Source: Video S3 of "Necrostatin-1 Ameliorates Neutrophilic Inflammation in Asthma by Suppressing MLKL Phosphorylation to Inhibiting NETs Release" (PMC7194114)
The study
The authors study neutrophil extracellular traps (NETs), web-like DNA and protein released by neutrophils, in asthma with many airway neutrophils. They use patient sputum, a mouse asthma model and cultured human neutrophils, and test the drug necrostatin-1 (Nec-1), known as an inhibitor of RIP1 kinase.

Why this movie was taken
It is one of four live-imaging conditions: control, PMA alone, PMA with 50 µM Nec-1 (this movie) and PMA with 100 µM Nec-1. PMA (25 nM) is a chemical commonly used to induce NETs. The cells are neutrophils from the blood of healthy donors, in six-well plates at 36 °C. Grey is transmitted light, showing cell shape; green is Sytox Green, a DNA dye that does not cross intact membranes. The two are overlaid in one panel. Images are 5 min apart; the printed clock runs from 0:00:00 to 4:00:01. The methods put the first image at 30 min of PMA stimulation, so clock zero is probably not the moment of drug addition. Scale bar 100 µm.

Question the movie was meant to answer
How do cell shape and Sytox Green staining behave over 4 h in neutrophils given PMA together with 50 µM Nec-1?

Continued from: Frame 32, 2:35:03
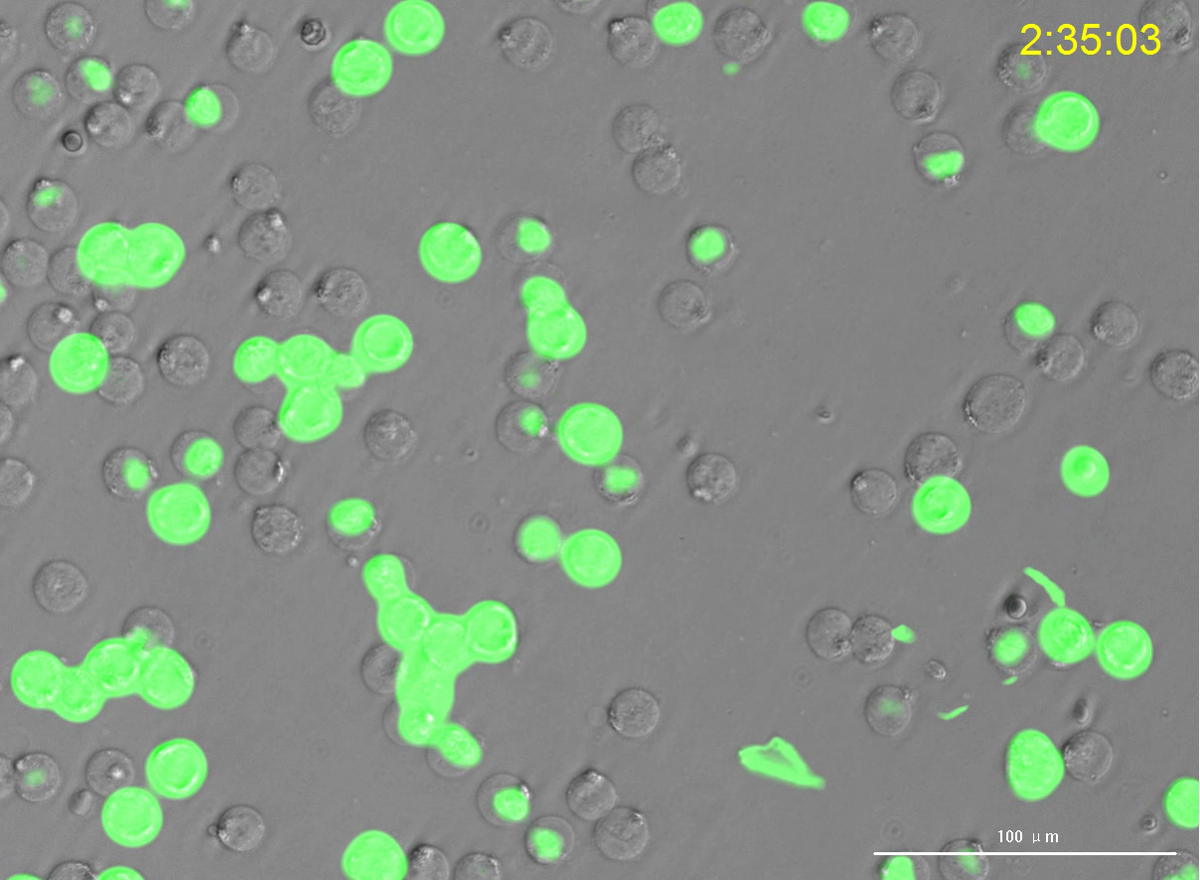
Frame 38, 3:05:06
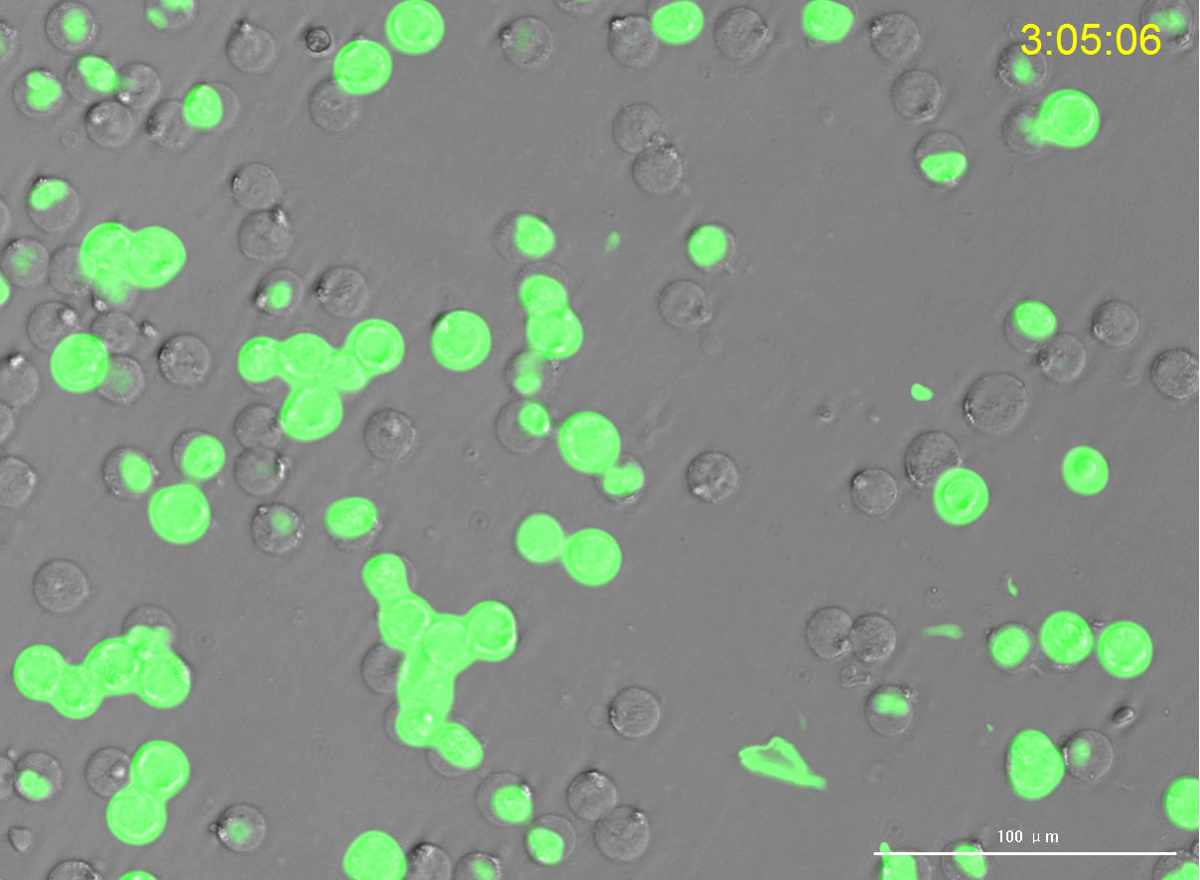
Membrane failure keeps spreading among the round neutrophils, though unevenly. About ten more cells become detectably Sytox-positive, several only faintly, while about 40 round neighbours still exclude the dye. Two cells first show a trace at about 2:40: by 3:05 one holds a bright, compact spot, while the other has reached less than half of full signal. Loss of the barrier therefore need not quickly give full staining; a small leak or tightly packed chromatin could each slow it.

Cells that were faint at 2:35 now mostly hold bright, off-centre DNA inside persisting outlines. The bodies that were already bright go on widening, typically from about 10 to 12 or 13 µm within outlines of about 17 µm. Marked chromatin swelling after lysis therefore remains possible, with continued brightening of saturated signal as the alternative. A few show hazier or irregular signal where they touch dead neighbours, including one whose stain now reaches up toward a dead pair. That could be chromatin loosening or escaping locally, but overlap is not excluded.

The loose strands keep drifting and no anchored web forms, so with 50 µM Nec-1 lysis continues, mostly with DNA retained.

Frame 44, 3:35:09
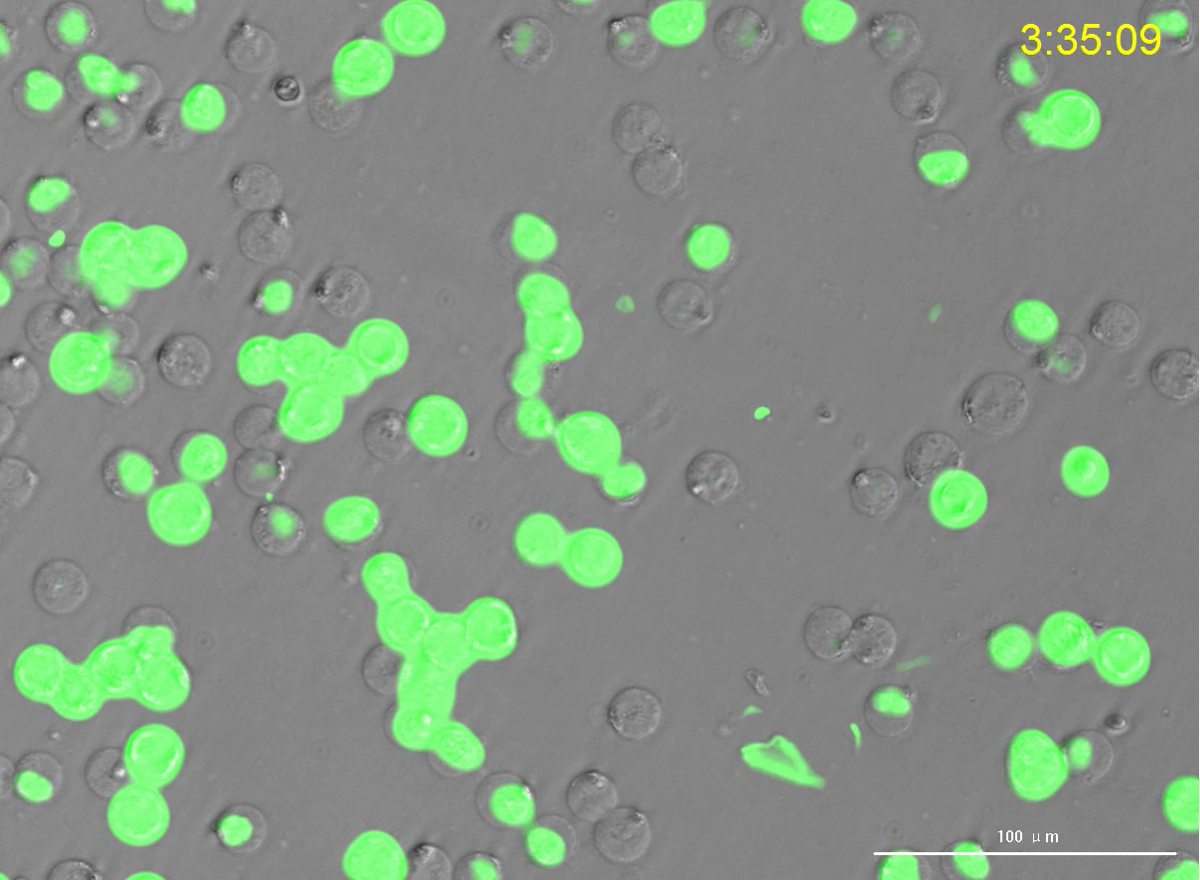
Membrane failure continues at an undiminished pace for the cells that are left. Three cells, two at the upper edge and one in the upper-left group, become clearly though faintly stained, and about five more show a first trace. About 33 round neighbours still exclude Sytox at 3:35. Roughly a fifth of the remaining intact cells thus leaked in this interval, much as in the one before, so falling numbers would partly reflect a shrinking pool. A cell only partly stained at 3:05 holds bright DNA by about 3:15, and one beside an oval early-dead cell brightens more gradually. Another, faint throughout, still roughly doubles its signal, so slow entry or poorly accessible chromatin explains it better than a stalled or resealed leak.

Most stained DNA stays off-centre inside its outline, and those bodies still widen by a micrometre or so. In the upper-left group, one cell's stain now extends onto its neighbour, which could be locally escaping chromatin or the neighbour itself becoming permeable. A strand appearing beside a dead pair near 3:25 is probably drifting debris, since it arrives and changes shape without growing from a cell.

With 50 µM Nec-1, membrane lysis thus remains incomplete and clear web-like NETs are still absent.

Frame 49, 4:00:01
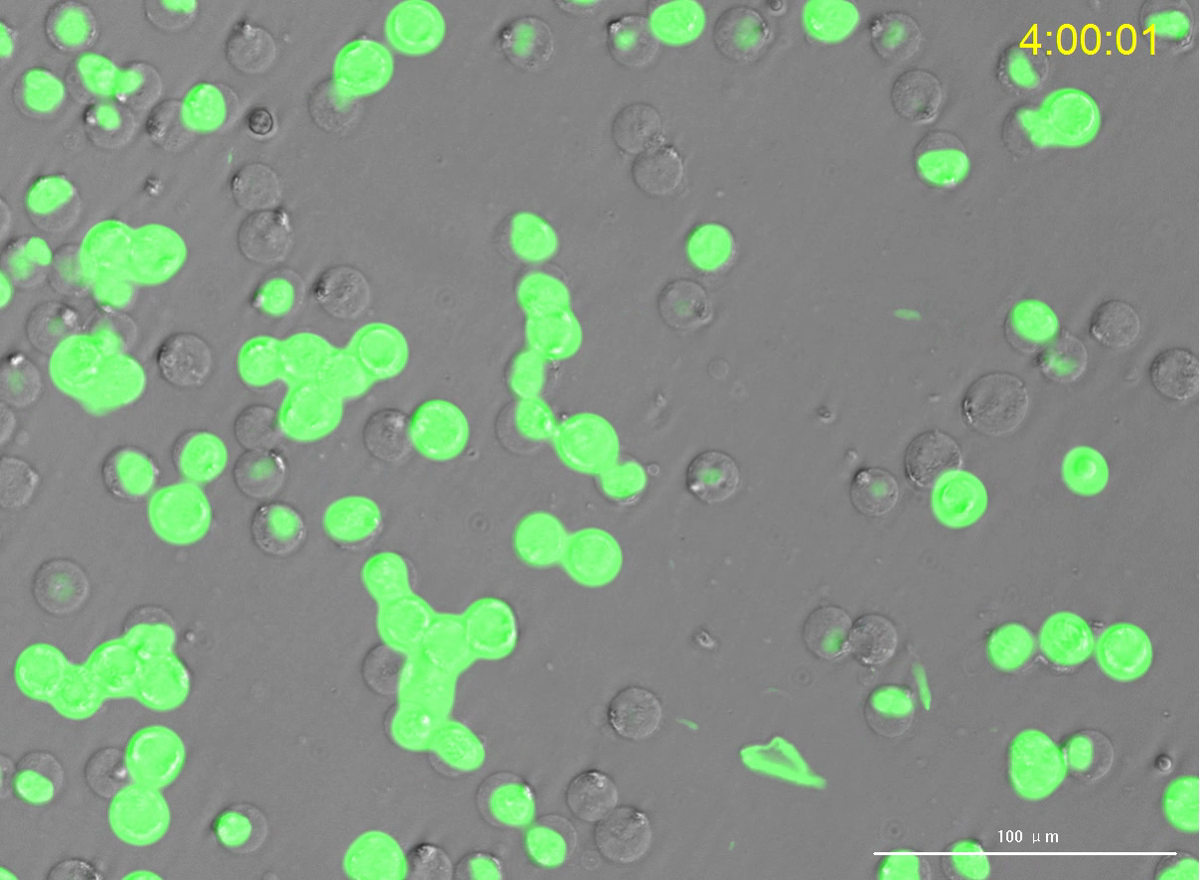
Membrane failure continues to the end, and one neutrophil shows the most abrupt change so far. Touching an early-dead cell in the left group, it holds only a hazy signal until 3:40. By 3:45 strongly stained material about 20 µm across fills its outline, bulging to a short point, then hardly spreads further. A faster breach with locally loosened chromatin could explain this, making it the best candidate here for limited DNA release, though overlap with its dead neighbour is not excluded.

Elsewhere, one dim cell in the upper-left group gains a compact bright spot, and about seven round cells that were unstained or at trace level become faintly but clearly stained, probably through small leaks. A nearby cell's apparent brightening is a drifting strand lying over it.

About 25 round neighbours still exclude Sytox at four hours. With 50 µM Nec-1, PMA therefore still produced widespread rounding and staggered, incomplete lysis, mostly with DNA retained and no clear web. In the PMA-alone movie, stained DNA instead lies in about twenty diffuse clouds at this time, so web-like release, more than lysis, is what is missing here. Sytox alone cannot identify the death pathway, and one field per condition limits the comparison.

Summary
PMA is known to drive neutrophils through oxidant production and chromatin loosening toward membrane rupture; Sytox Green marks the cells whose DNA becomes accessible. With 50 µM Nec-1 present, the cells passed through two separable stages. At 0:00 about 30 cells were already permeable, while most others were flattened, ruffled or compact. By 0:20 many had retracted and blebbed; between about 0:40 and 1:35 most became round and evenly granular while still excluding dye, probably because actin structure failed and nuclei rounded. New permeabilization began near 1:15 and spread cell by cell to the end; from about 2:35, roughly a fifth of the remaining intact cells leaked every half hour. DNA first stained as a small spot, then as a compact, usually off-centre body that widened to about 11 to 15 µm within a persisting outline. One cell changed abruptly near 3:45, its stain filling the outline, a possible limited release. At 4:00 about 25 round cells still excluded Sytox. No clear web appeared, so the movie shows staggered, incomplete lysis, mostly with DNA retained.

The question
Neutrophils given PMA with 50 µM Nec-1 rounded widely, then admitted Sytox gradually and incompletely. The frames at 0:00 and 0:55 show shape change without clear new staining; 1:35 shows the first lysis; 3:05 and 4:00 show many cells with confined DNA beside unstained round neighbours. The companion movies help place this. Untreated cells stay almost free of Sytox. With PMA alone, most cells are still flattened or lobed when these are rounding, and diffuse DNA clouds spread from about 1:35, reaching about twenty by 4:00; here there are none, and with 100 µM Nec-1 about one, although many cells lyse. Nec-1 therefore seems to redirect the response toward rounding and lysis with retained DNA, rather than abolish death. One field per condition, unequal early-dead counts, drift and the missing first 30 minutes limit this. The movies do not test whether RIP1 kinase is the target, and Sytox cannot identify the death pathway.

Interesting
1. Early-dead cells have stain filling a round body that widens from about 15 to 18.5 µm by 0:55, whereas later-lysing cells start with a spot of about 5 µm that grows to 11 to 15 µm, usually short of the cell outline. In PMA-induced NET formation chromatin is reported to fill the cell before the membrane ruptures (PMC6138659), so the later deaths here may breach the membrane before chromatin has fully expanded. Confidence is moderate, since brightening can widen saturated bodies. Test: unsaturated confocal imaging with a permeant DNA dye, citrullinated histone and lamin staining.

2. Round cells keep intact membranes for tens of minutes to hours, and the fraction of intact cells leaking per half hour stays nearly steady. Rupture may need its own, largely random trigger after rounding. Confidence is high for the delay, low for the trigger. Test: track single cells with dyes of different sizes, with calcium or gasdermin D and MLKL perturbed.

3. Early-dead cells drift at first, but many later sit in chains and clusters with newly permeable neighbours. Exposed DNA may be adhesive, or dead cells may promote neighbours' lysis; chance crowding is an alternative. Confidence is low. Test: DNase, gentle flow, and comparing contact with rupture times against randomized positions.

